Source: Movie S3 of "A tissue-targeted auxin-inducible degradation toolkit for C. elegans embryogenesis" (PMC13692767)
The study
The authors build strains that degrade a tagged protein in chosen tissues and at chosen stages of C. elegans embryogenesis. Their test protein is LET-502, the worm Rho kinase, which promotes actomyosin contractility.

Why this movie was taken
Before using degradation, they check whether the tag is on all functionally important isoforms of LET-502, by comparing RNAi against the let-502 gene with RNAi against the GFP tag. All embryos carry AID*::GFP::LET-502 at the endogenous locus (green). Mothers were injected with double-stranded RNA; whether these embryos come from the single- or double-injection protocol is not certain. Three rows, one embryo each: control (top), let-502(RNAi) (middle), gfp(RNAi) (bottom). Left column brightfield, right column LET-502 fluorescence. Spinning disk confocal, 60X; the methods give stacks of 18 planes 2 µm apart every 20 min for most experiments, at about 22°C. No clock or scale bar is visible in the frames seen.

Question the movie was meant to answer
How do the green signal and the development and shape of the embryos compare between the control and the two RNAi treatments?

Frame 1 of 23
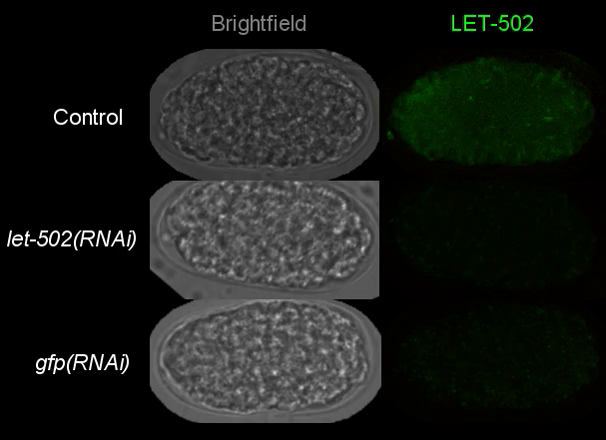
These are three *C. elegans* embryos, each a compact mass of cells inside its eggshell, before the body has begun to lengthen. In normal embryos, epidermal cells later enclose the body and squeeze it around its circumference, turning the ovoid into a long, thin worm. LET-502, the Rho kinase, drives this by raising myosin light chain phosphorylation, both directly and by restraining the myosin phosphatase MEL-11. The lateral seam cells are known to supply much of the force, while actin bundles in neighbouring epidermis transmit it.

The experiment asks whether the GFP tag is on every LET-502 isoform that matters. RNAi against *gfp* destroys only tagged transcripts, so an important untagged isoform should leave those embryos healthier than *let-502(RNAi)* embryos.

The control already contains LET-502 across most of its cells, somewhat enriched at one end and in patches near the surface. Both RNAi embryos are nearly dark, with faint specks that may be autofluorescence, so either dsRNA has already removed most tagged protein. Yet all three have similar ovoid, granular bodies. The depleted embryos have therefore built a cell mass with little detectable LET-502, though residual or earlier maternal protein could have helped. Any difference in shaping is still to come.

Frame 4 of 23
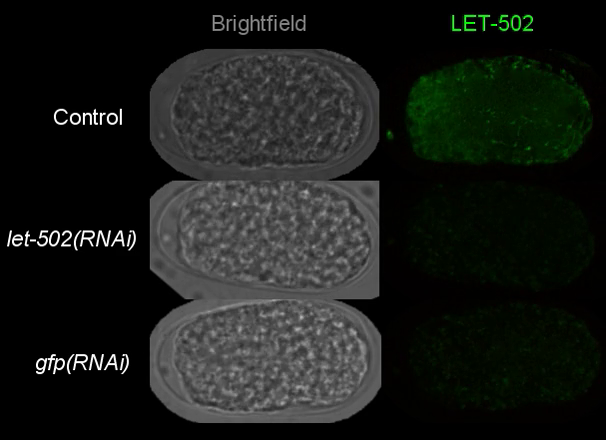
The control embryo is redistributing LET-502 more than adding to it: average brightness hardly changes, while the diffusely bright end gains a little and spots and short lines sharpen near the surface, mostly in the opposite half. These structures become clearer from frame to frame, so they are not flicker. They are probably cell contacts or contractile actomyosin assemblies, perhaps in the young epidermis, although remnants of recent cell divisions could look similar. Such enrichment would place the kinase where myosin needs activating before elongation.

All three embryos meanwhile draw one end back from the eggshell and blunt it, mostly by the third frame. This is probably the head end, rearranging around the time of epidermal enclosure. Because both RNAi embryos do it while staying nearly dark, the change seems not to need normal LET-502 levels; residual kinase or other myosin activators such as MRCK-1 could suffice.

None has begun elongating, so *let-502* and *gfp* RNAi still look equivalent, but the decisive test of contractility lies ahead.

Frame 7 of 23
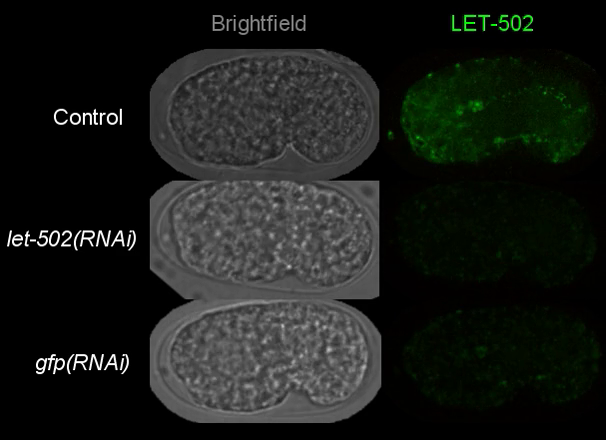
All three embryos are now bending into the comma shape, the first step of elongation. A ventral indentation appears by the sixth frame and deepens by the seventh, separating a larger end from a smaller one. This supports the earlier guess that the blunted end is the head; in all three it has rounded out again toward the eggshell.

In the control, a new LET-502 cluster appears inside the head, perhaps in the forming pharynx, and a fine row of spots runs from it in an arc toward the tail. That course fits the midline of the developing gut, although epidermal junctions could look similar. A separate line beside the cleft may be ventral epidermal junctions or cortical actomyosin, where the kinase could raise tension.

Both RNAi embryos bend while almost dark, so this early step tolerates strong LET-502 loss, probably through residual kinase or parallel myosin activation. The *gfp(RNAi)* head already holds a faint patch matching the control's cluster, so some tagged protein probably remains. The *let-502(RNAi)* cleft looks shallowest, but embryo orientation or focal plane could explain that. No rupture is visible, and the treatments have not clearly diverged.

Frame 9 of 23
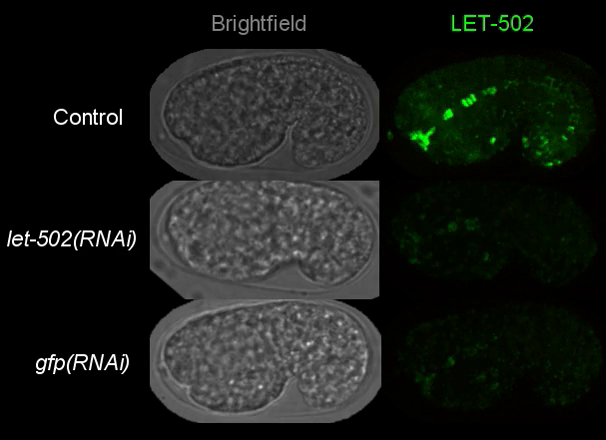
The control embryo is concentrating LET-502 into a few structures as it deepens its fold. The head cluster sharpens into discrete, partly striped blocks, and a branched accumulation builds at the front of the head. It lies beside a small surface notch, probably the shallow sensory depression that marks the future mouth in other embryos (PMC4395870). With fine spots running toward the tail, these form an axial chain that fits the developing mouth, pharynx and gut. Local recruitment probably adds to any new synthesis, since the diffuse head signal fades; in other embryos actomyosin constricts cell apices as the mouth opens (PMC7900421), so contractility here could help shape organs. A separate ventral spot ahead of the cleft may belong to the excretory system.

Both RNAi embryos show much fainter clusters in matching head positions, and a matching ventral spot, suggesting real residual LET-502 rather than only autofluorescence. Knockdown is strong but incomplete, which may help explain their continued bending. The *gfp(RNAi)* fold and front notch resemble the control's, while the *let-502(RNAi)* cleft has deepened but stays broader and shallower. That could mean weaker contraction, a delay or a different orientation; it does not yet establish an untagged isoform.

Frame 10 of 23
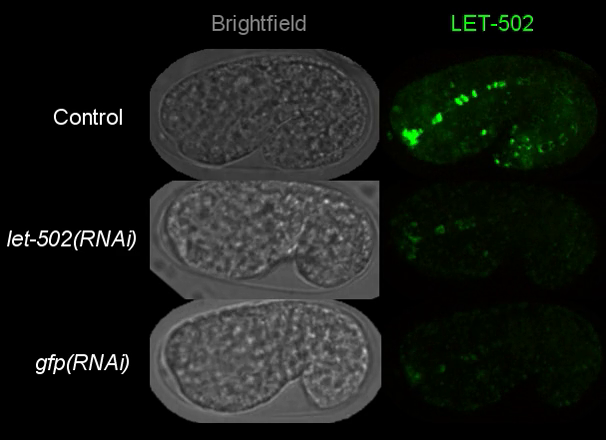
The control embryo has begun elongating: its tail now reaches forward beneath the body, narrowing the open cleft to a long contact line. Neither RNAi embryo shows a comparable advance, making this the first clear divergence. It fits the known role of LET-502 in activating epidermal myosin to squeeze the body circumferentially, although the force-producing cells cannot be identified here.

In the control, the branched front-of-head accumulation contracts into a compact cluster, while the blocks behind it spread into a longer row of separate spots. The developing mouth and pharynx are probably tightening and lengthening, respectively, with LET-502 retained at cell contacts. The matching residual signal in *let-502(RNAi)* remains faint, and its front cluster stays dispersed.

The *let-502(RNAi)* cleft has deepened to resemble that of *gfp(RNAi)*, so its earlier shallowness was probably delay or orientation. Both RNAi embryos now lag similarly, as expected if the tag marks the important isoforms, but one interval cannot distinguish delay from arrest.

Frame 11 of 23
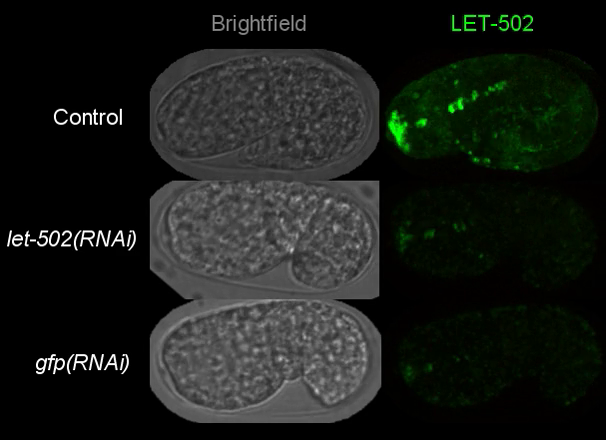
The control embryo is lengthening further: its head narrows toward the tip and its tail slides farther forward beneath it, so the two now lie closely apposed. Neither RNAi embryo matches this. The *let-502(RNAi)* fold tightens but the body stays thick, while the *gfp(RNAi)* cleft opens into a broader notch, perhaps through weaker tension, though rotation could explain it. Bending without matching extension is consistent with inadequate epidermal squeezing after either treatment.

In the control, the front LET-502 cluster reaches the head tip and spreads into a transverse band, so the compact form I read as tightening was brief or a matter of viewing angle. The blocks behind it move forward more than the rear spots, as if a developing pharynx were being stretched as the head lengthens. Faint fibrils now appear in the folded body, possibly cortical actomyosin in the epidermis.

The residual front cluster in *let-502(RNAi)* gathers too, so its earlier dispersal was probably delay.

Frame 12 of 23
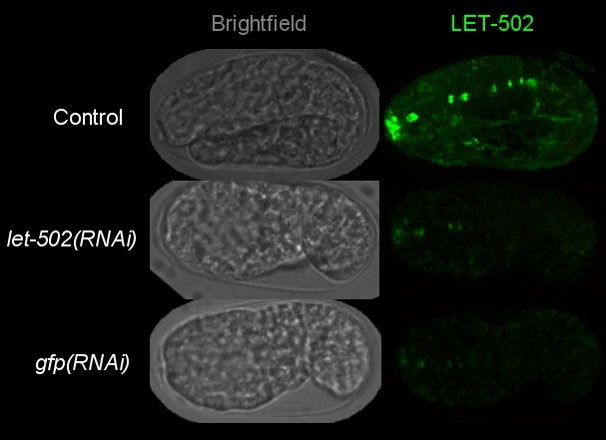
The control embryo has reached roughly the twofold stage: its body thins and its tail tip now lies just behind the head. The rear LET-502 spots shift backward while the middle pair holds position and the cluster ahead of it moves forward. The gap between that cluster and the pair grows by about a third, which supports a developing pharynx being stretched as the body extends. The head-tip band gathers into a smaller cluster, probably as the mouth region narrows. Long, thin LET-502 lines now run along the folded body; epidermal junctions drawn out by elongation are plausible, but gut or excretory canal surfaces could look similar.

Both RNAi embryos remain thick, with a blunt tail lobe that has not advanced beneath the head. The *gfp(RNAi)* notch has narrowed again to resemble the *let-502(RNAi)* fold, so its earlier opening was probably a passing bend or rotation rather than lost tension. Both retain faint head clusters and a pair of spots behind them. The matching gap widens about half as much in *let-502(RNAi)* and hardly at all in *gfp(RNAi)*, so residual kinase has supported at most slight lengthening. Their similar failure strengthens the case that the tag covers the important isoforms.

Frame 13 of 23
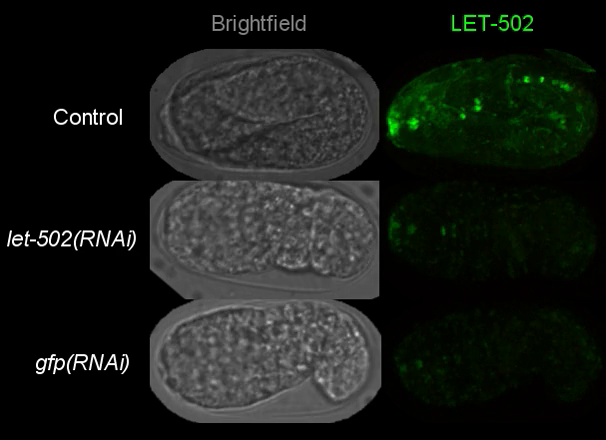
The control embryo keeps elongating past twofold and has probably begun rolling inside its eggshell. In brightfield, its single head-tail contact line is replaced by oblique, overlapping body outlines. In other wild-type embryos muscle activity starts just before twofold (PMC11189629), so movement between frames probably explains the change in view. It would also explain why the long LET-502 lines along the folded body break up, leaving their identity open, while fine fibrils appear over the head.

The head-tip cluster and the one behind it hold position, but the middle pair shifts backward and the rear spots shift farther. This graded displacement fits axial stretching of the developing pharynx and gut, although bending contributes. In *let-502(RNAi)*, the faint matching pair sharpens into transverse bars but barely gains distance from the cluster ahead, so its head is hardly stretching.

Both RNAi embryos remain thick. The *let-502(RNAi)* body gains a second crease and bulge, and the *gfp(RNAi)* notch reopens. These changes may be weak twitches or bulging under uneven tension; neither produces extension like the control's.

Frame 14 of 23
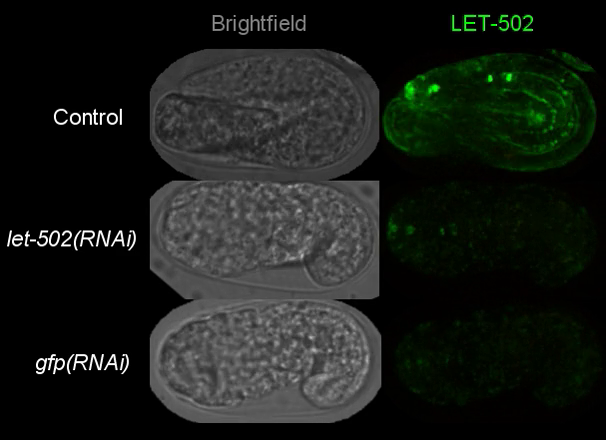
The control embryo is now long enough to need another loop. Its head tip no longer reaches the front of the eggshell, because a darker, rounded body segment, probably the tail or a loop near it, has pushed past it. This fits growth beyond twofold, with rolling adding to the change in view. Long LET-502 lines reappear as nested curves around the posterior bend, so their break-up was a matter of orientation. Beside them, a chain of spots follows the bend, perhaps along the gut; the continuous lines could be epidermal junctions or excretory canals. If the bright pair behind the front clusters is the former middle pair, it lies about a tenth farther from them while its own two spots keep their spacing, which suggests a little more foregut stretching.

The faint pair in *let-502(RNAi)* stays put, so that head is hardly lengthening. Its two creases become one deep notch, while the *gfp(RNAi)* tail lobe curls more tightly. Such changeable bending without comparable extension fits muscle twitches or uneven tension, and both treatments continue to fail alike.

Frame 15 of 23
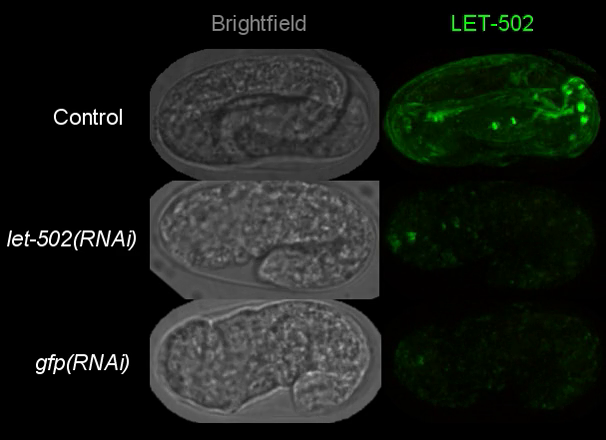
The control embryo has probably turned around inside its eggshell, as a long, muscular embryo can. Its bright LET-502 group now lies at the opposite end, and the pair behind it keeps its spacing but faces the new end. Brightfield shows long body segments folded past each other, consistent with elongation beyond twofold. Branched LET-502 tracts just behind the head tip may be excretory or sensory-organ structures. A streak near the other end could be rectal, but this new view cannot separate recruitment from rotation.

The *let-502(RNAi)* tail lobe reaches farther forward beneath the body, so that embryo is not completely fixed in shape. Its faint head pair tilts but stays about as far from the front clusters, arguing for bending or slight posterior lengthening, not head stretching. The *gfp(RNAi)* body draws away from the eggshell behind a bulging head, with opposing creases; muscle contraction or uneven epidermal tension could do this. Their shapes now differ, but both remain thick and far shorter than the control.

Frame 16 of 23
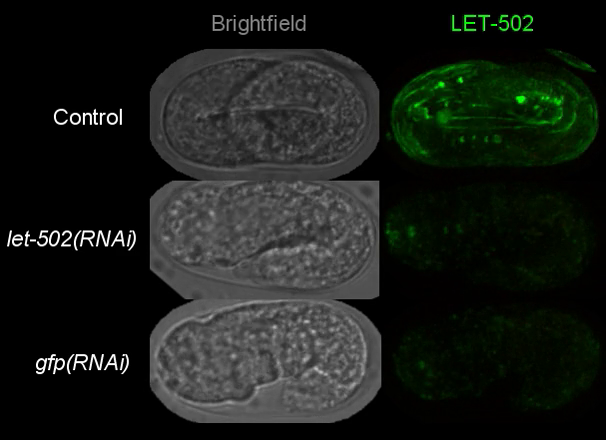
The control embryo keeps moving and refolding inside the eggshell, as a long, muscular worm can. Brightfield now shows a long, straight contact between body segments crossed by an oblique fold. The compact head-tip group becomes a smaller curved cluster, and the pair behind it now lies near the opposite end with its spacing kept. Stretching could contribute, but this new view mainly reflects movement.

Long, parallel LET-502 lines run along the middle, one ending at a rounded, diffuse patch. That might be an excretory cell body with its canal, although epidermal junctions remain possible. A separate row of four spots could mark gut or another internal organ.

In *let-502(RNAi)*, the tail lobe tapers slightly, but the faint head pair straightens almost in place, so its earlier tilt was bending. The *gfp(RNAi)* embryo partly smooths its dorsal crease and its tail lobe becomes less distinct. Both still change shape without clear lengthening, probably through twitching or uneven tension, so the two treatments still match.

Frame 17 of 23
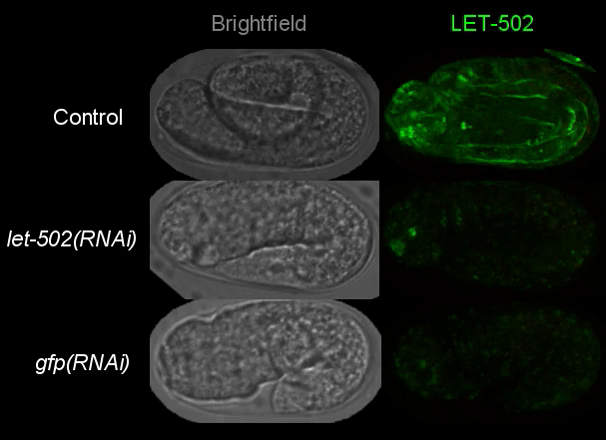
The control embryo refolds again, as expected of a long worm moving inside its eggshell. A rounded body segment now lies crosswise at one end, with other segments folded behind it. A bright LET-502 group now lies in this end and may be the head tip turned back, but I cannot trace it confidently from the last view. Long LET-502 lines run along several body segments and curve together around the opposite bend. They therefore follow the body axis, which fits either excretory canals or epidermal junctions.

In *let-502(RNAi)*, the front cluster moves ventrally while the faint bars behind it move dorsally and tilt, their distance from the cluster behind the tip almost unchanged. The head is thus nodding or rotating without stretching. A small rounded bulge forms under the head, perhaps a fold made by the nod, although a locally weak body wall could also do this; nothing leaks from it. The tail lobe tapers to a wedge, perhaps a little local narrowing, but the body remains thick.

The *gfp(RNAi)* embryo deepens its dorsal crease and regains a distinct, folded tail lobe, so the previous smoothing was transient. Neither depleted embryo catches up with the control; their shared failure to extend matters more than their differing folds.

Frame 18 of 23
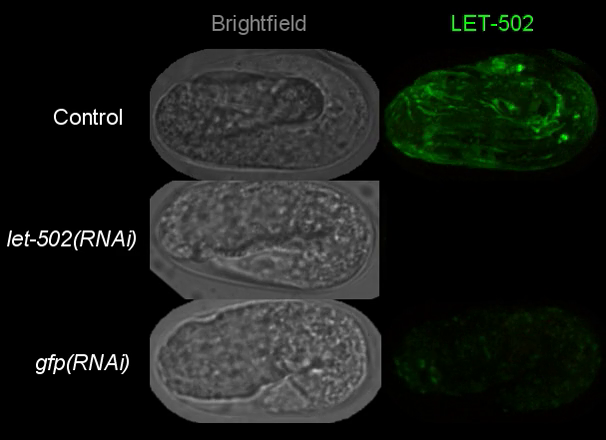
The control embryo refolds again: a rounded end or loop of its body now lies inside the curve of another segment, as expected of a long worm moving in a tight eggshell. LET-502 traces an arc beside that rounded end, while the long continuous lines give way to many short, fine lines, several running along the body. These could be epidermal junctions or cortical actomyosin seen from a new side. A bright group has moved to the embryo's edge, but I cannot match it to the head tip.

The *let-502(RNAi)* embryo loses every trace of fluorescence, even its background haze, in one interval. This is probably a missing image rather than sudden loss of the residual kinase, because its body is still present in brightfield. Its tail wedge looks smoother and clearer, perhaps after a twist or focus change.

The *gfp(RNAi)* embryo again relaxes its dorsal crease, and its tail lobe shows as a small wedge. A second faint spot brightens just behind and ventral to the one in its head, so some tagged protein probably persists there. Neither depleted embryo lengthens, so elongation failure remains their shared phenotype.

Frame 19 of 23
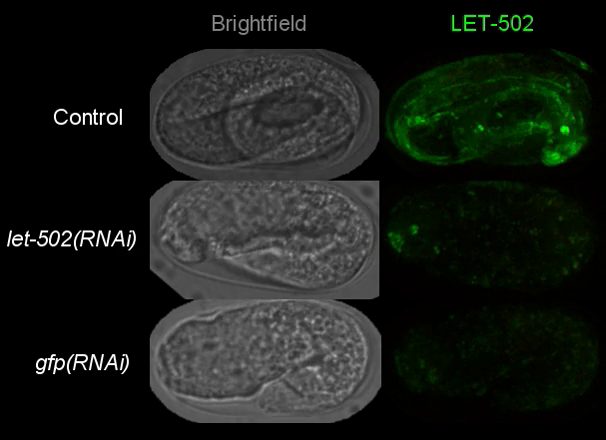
The control embryo refolds again, and its body now forms an elongated coil, with one segment curving around another in brightfield, as expected of a worm well past twofold. LET-502 again traces long, smooth lines along the outer segment and around the bend, so last interval's short lines reflected a changed view, not breakdown of these structures. A bright, lobed LET-502 group now lies at one rounded end with a compact spot close by. This could be the head tip and the cluster behind it, but the turn between frames prevents firm tracing.

The *let-502(RNAi)* embryo's faint head-tip cluster and the patch behind it return, confirming that the blank was a missing image. The bars once visible farther back do not stand out; a compact ventral spot shows instead, so a turned head may hide them. The head-tip cluster and patch stay close together, and a crease pinches the head from below. Specks farther back differ spectrally from GFP and are probably gut-granule autofluorescence, which would mean that gut cells are differentiating although the body has not elongated.

The *gfp(RNAi)* tail lobe becomes broader and more sharply creased, while its head signal stays very weak. Both depleted bodies remain short and thick, so this is persistent elongation failure rather than a brief delay.

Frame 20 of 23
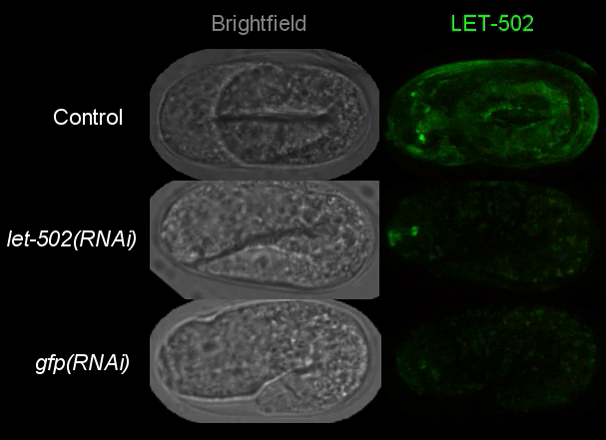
The control embryo turns and refolds again, as a muscular worm several folds long can. Its body now shows two segments pressed along a straight contact, with another curving across their ends. LET-502 lines nest around the opposite bend, following the stacked body, while a shorter row of spots lines the inner fold and could mark gut or epidermal contacts. The bright lobed group has left that bend, and a compact spot with branching signal appears at the other end. This may be the head after a turn, but neither can be traced confidently, so a local change in LET-502 abundance cannot be inferred.

The *let-502(RNAi)* tail wedge lies more closely along the body beneath a longer, cleaner cleft, its tip near the head. Some slow tail narrowing is possible, but the head-tip cluster and the nearest patch keep their spacing, and the other patch dims, so the head has not stretched. The *gfp(RNAi)* embryo barely changes and stays nearly dark. Both remain short and thick, still sharing the elongation defect.

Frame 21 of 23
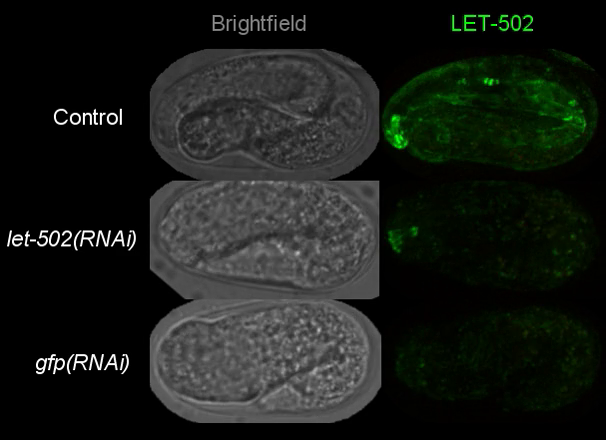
The control embryo has turned and refolded again, so its long body now lies in an S-shaped contact with a small rounded segment tucked into one end. The turn brings a bright, lobed LET-502 group back into view at the opposite end, probably the head tip. A faint cluster and a compact row of spots lie well apart along the next segment. If these are the pharyngeal or valve structures followed earlier, their wide spacing fits a stretched foregut, but I cannot trace them through the turn. Fine LET-502 lines converge at the far bend, as epidermal junctions or canals gathered by folding would.

In *let-502(RNAi)*, the head-tip cluster opens into a fan while the nearest patch keeps its distance, so residual kinase is still localised in an unstretched head. Its cleft bows slightly over the tail wedge. The *gfp(RNAi)* embryo smooths its dorsal crease and shows a smaller tail wedge, probably more bending. Neither lengthens, so both still share the defect.

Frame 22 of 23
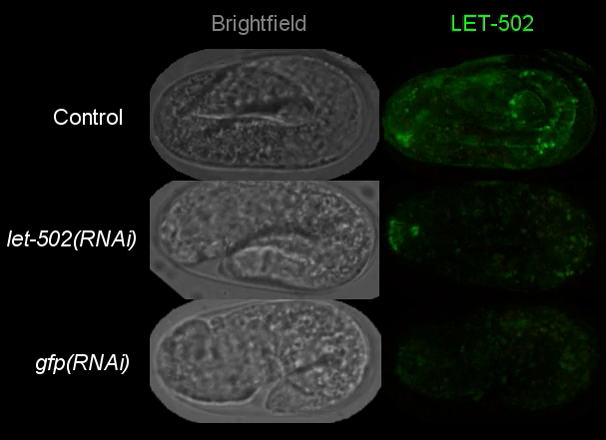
The control embryo has refolded again, as a long, motile worm does: one body segment now curves around the end of a long, straight contact between others. Its bright head-tip group is no longer distinct; only a weaker, diffuse patch remains near that end, and this probably reflects the turn rather than LET-502 loss. Around the opposite bend, LET-502 forms a ladder of two curved lines joined by short rungs. This looks like junctions outlining a row of epidermal cells, perhaps seam cells, and favours epidermis over excretory canal for at least these lines, although folded cortex or gut contacts could look similar.

In *let-502(RNAi)*, the tail wedge pulls back from the head and becomes blunter and thicker, so the tail narrowing I suggested was at least partly reversible bending. The residual head-tip fan flattens into a transverse band, still close to the patch behind it. The *gfp(RNAi)* embryo again deepens its opposing creases, pinching a rounded head from the rear body. Both continue to change shape without lengthening, so the treatments still match.

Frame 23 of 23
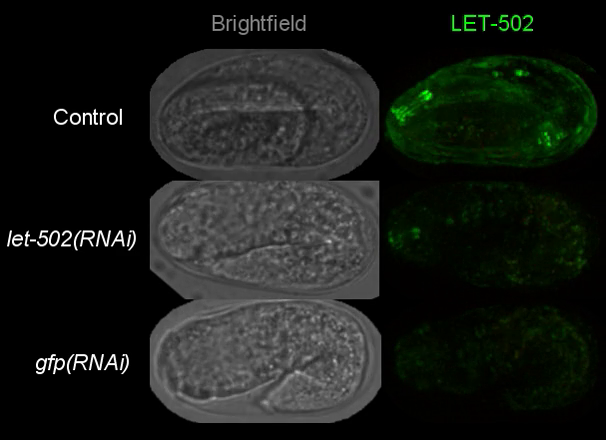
The control embryo turns its head back into view, confirming that the dimming last interval was movement, not LET-502 loss. Fine parallel LET-502 lines join the head-tip cluster to a compact cluster behind it, as expected for cell contacts along the mouth and anterior pharynx. Two spots lie farther back, probably the pair followed earlier. The *let-502(RNAi)* embryo shows a similar faint sequence, but packed much closer to its tip. If these are the same structures, its foregut has formed the same parts without being stretched. Spots near the control's opposite bend could be tail or rectal contacts.

The *let-502(RNAi)* tail wedge tapers forward again and *gfp(RNAi)* smooths its dorsal crease, more reversible bending. Both end short and thick beside a folded, motile worm. With one embryo each and some residual kinase, this cannot exclude a minor untagged isoform, but the matching failure to elongate supports the tag marking the LET-502 isoforms that matter for elongation.

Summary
LET-502 promotes myosin activity. In other work, epidermal contraction of this kind squeezes the *C. elegans* embryo around its circumference and lengthens it. No clock is visible; if stacks were 20 min apart, the movie spans about 7.3 h.

At frame 1 the control had diffuse LET-502 and both RNAi embryos were nearly dark, yet all three were similar ovoids. All bent into the comma shape by frames 6–7 (about 1.7–2 h). From frames 7–8 the control concentrated LET-502 into a chain of spots, probably in the developing mouth, pharynx and gut. It began elongating at frame 10 (3 h) and reached about twofold by frame 12 (3.7 h). From frame 13 it changed posture repeatedly, probably through muscle activity, with long LET-502 lines following its folded body.

Both depleted embryos stayed short and thick through frame 23. They creased and relaxed reversibly without visible rupture, and probable gut granules brightened in them, so differentiation seems to have continued. Weak LET-502 remained in the head, more clearly in *let-502(RNAi)*.

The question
Both RNAi treatments strongly reduce the LET-502 signal from frame 1, to about a quarter to a third of the control's displayed brightness with autofluorescence included, and both block most elongation. The embryos match the control through comma stage (frames 1–7), diverge at frame 10, and differ plainly from it by frames 12–15; frame 23 shows two thick bodies beside a folded worm. Their creases differ, but *gfp(RNAi)* is not visibly healthier, as an important untagged isoform would predict. The movie therefore answers the visual comparison clearly, but isoform coverage only partly. It supports tagging of the isoforms needed for elongation, but one embryo per treatment, incomplete knockdown and no hatching data leave room for a minor untagged isoform. Frame 18's blank *let-502(RNAi)* fluorescence is a missing image.

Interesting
1. LET-502 concentrates in a probable foregut chain from frames 7–8. Between frames 10 and 14 one gap in the control's chain more than doubles, while the faint *let-502(RNAi)* chain spreads by less than half. In Movie S4, an embryo with LET-502 degraded in the epidermis keeps bright head clusters, yet they also stay packed in a short body. This suggests that the clusters are largely outside the epidermis and that elongation stretches the foregut, rather than foregut LET-502 lengthening it alone. The enrichment is clear; its identity is moderately sure. Pharyngeal and junction markers, with pharynx-specific degradation, would test whether the kinase also shapes the foregut.

2. Depleted embryos bend to comma stage, then keep changing shape reversibly. Residual kinase or MRCK-1 could support early bending, and muscle could drive the later movements. The bending is certain; its causes are guesses. Combine LET-502 degradation with *mrck-1* loss, and image quickly with muscle blocked by *unc-112(RNAi)*.

3. Residual head LET-502 starts out similar in the two treatments (frames 8–9), then brightens in *let-502(RNAi)* and fades after *gfp* RNAi. Head cells may resist RNAi or make more LET-502, with *gfp* silencing more lasting, or the embryos may simply differ. The trend is visible; confidence in any cause is low. Quantify many embryos, with untagged controls for autofluorescence, and compare with auxin-induced degradation.

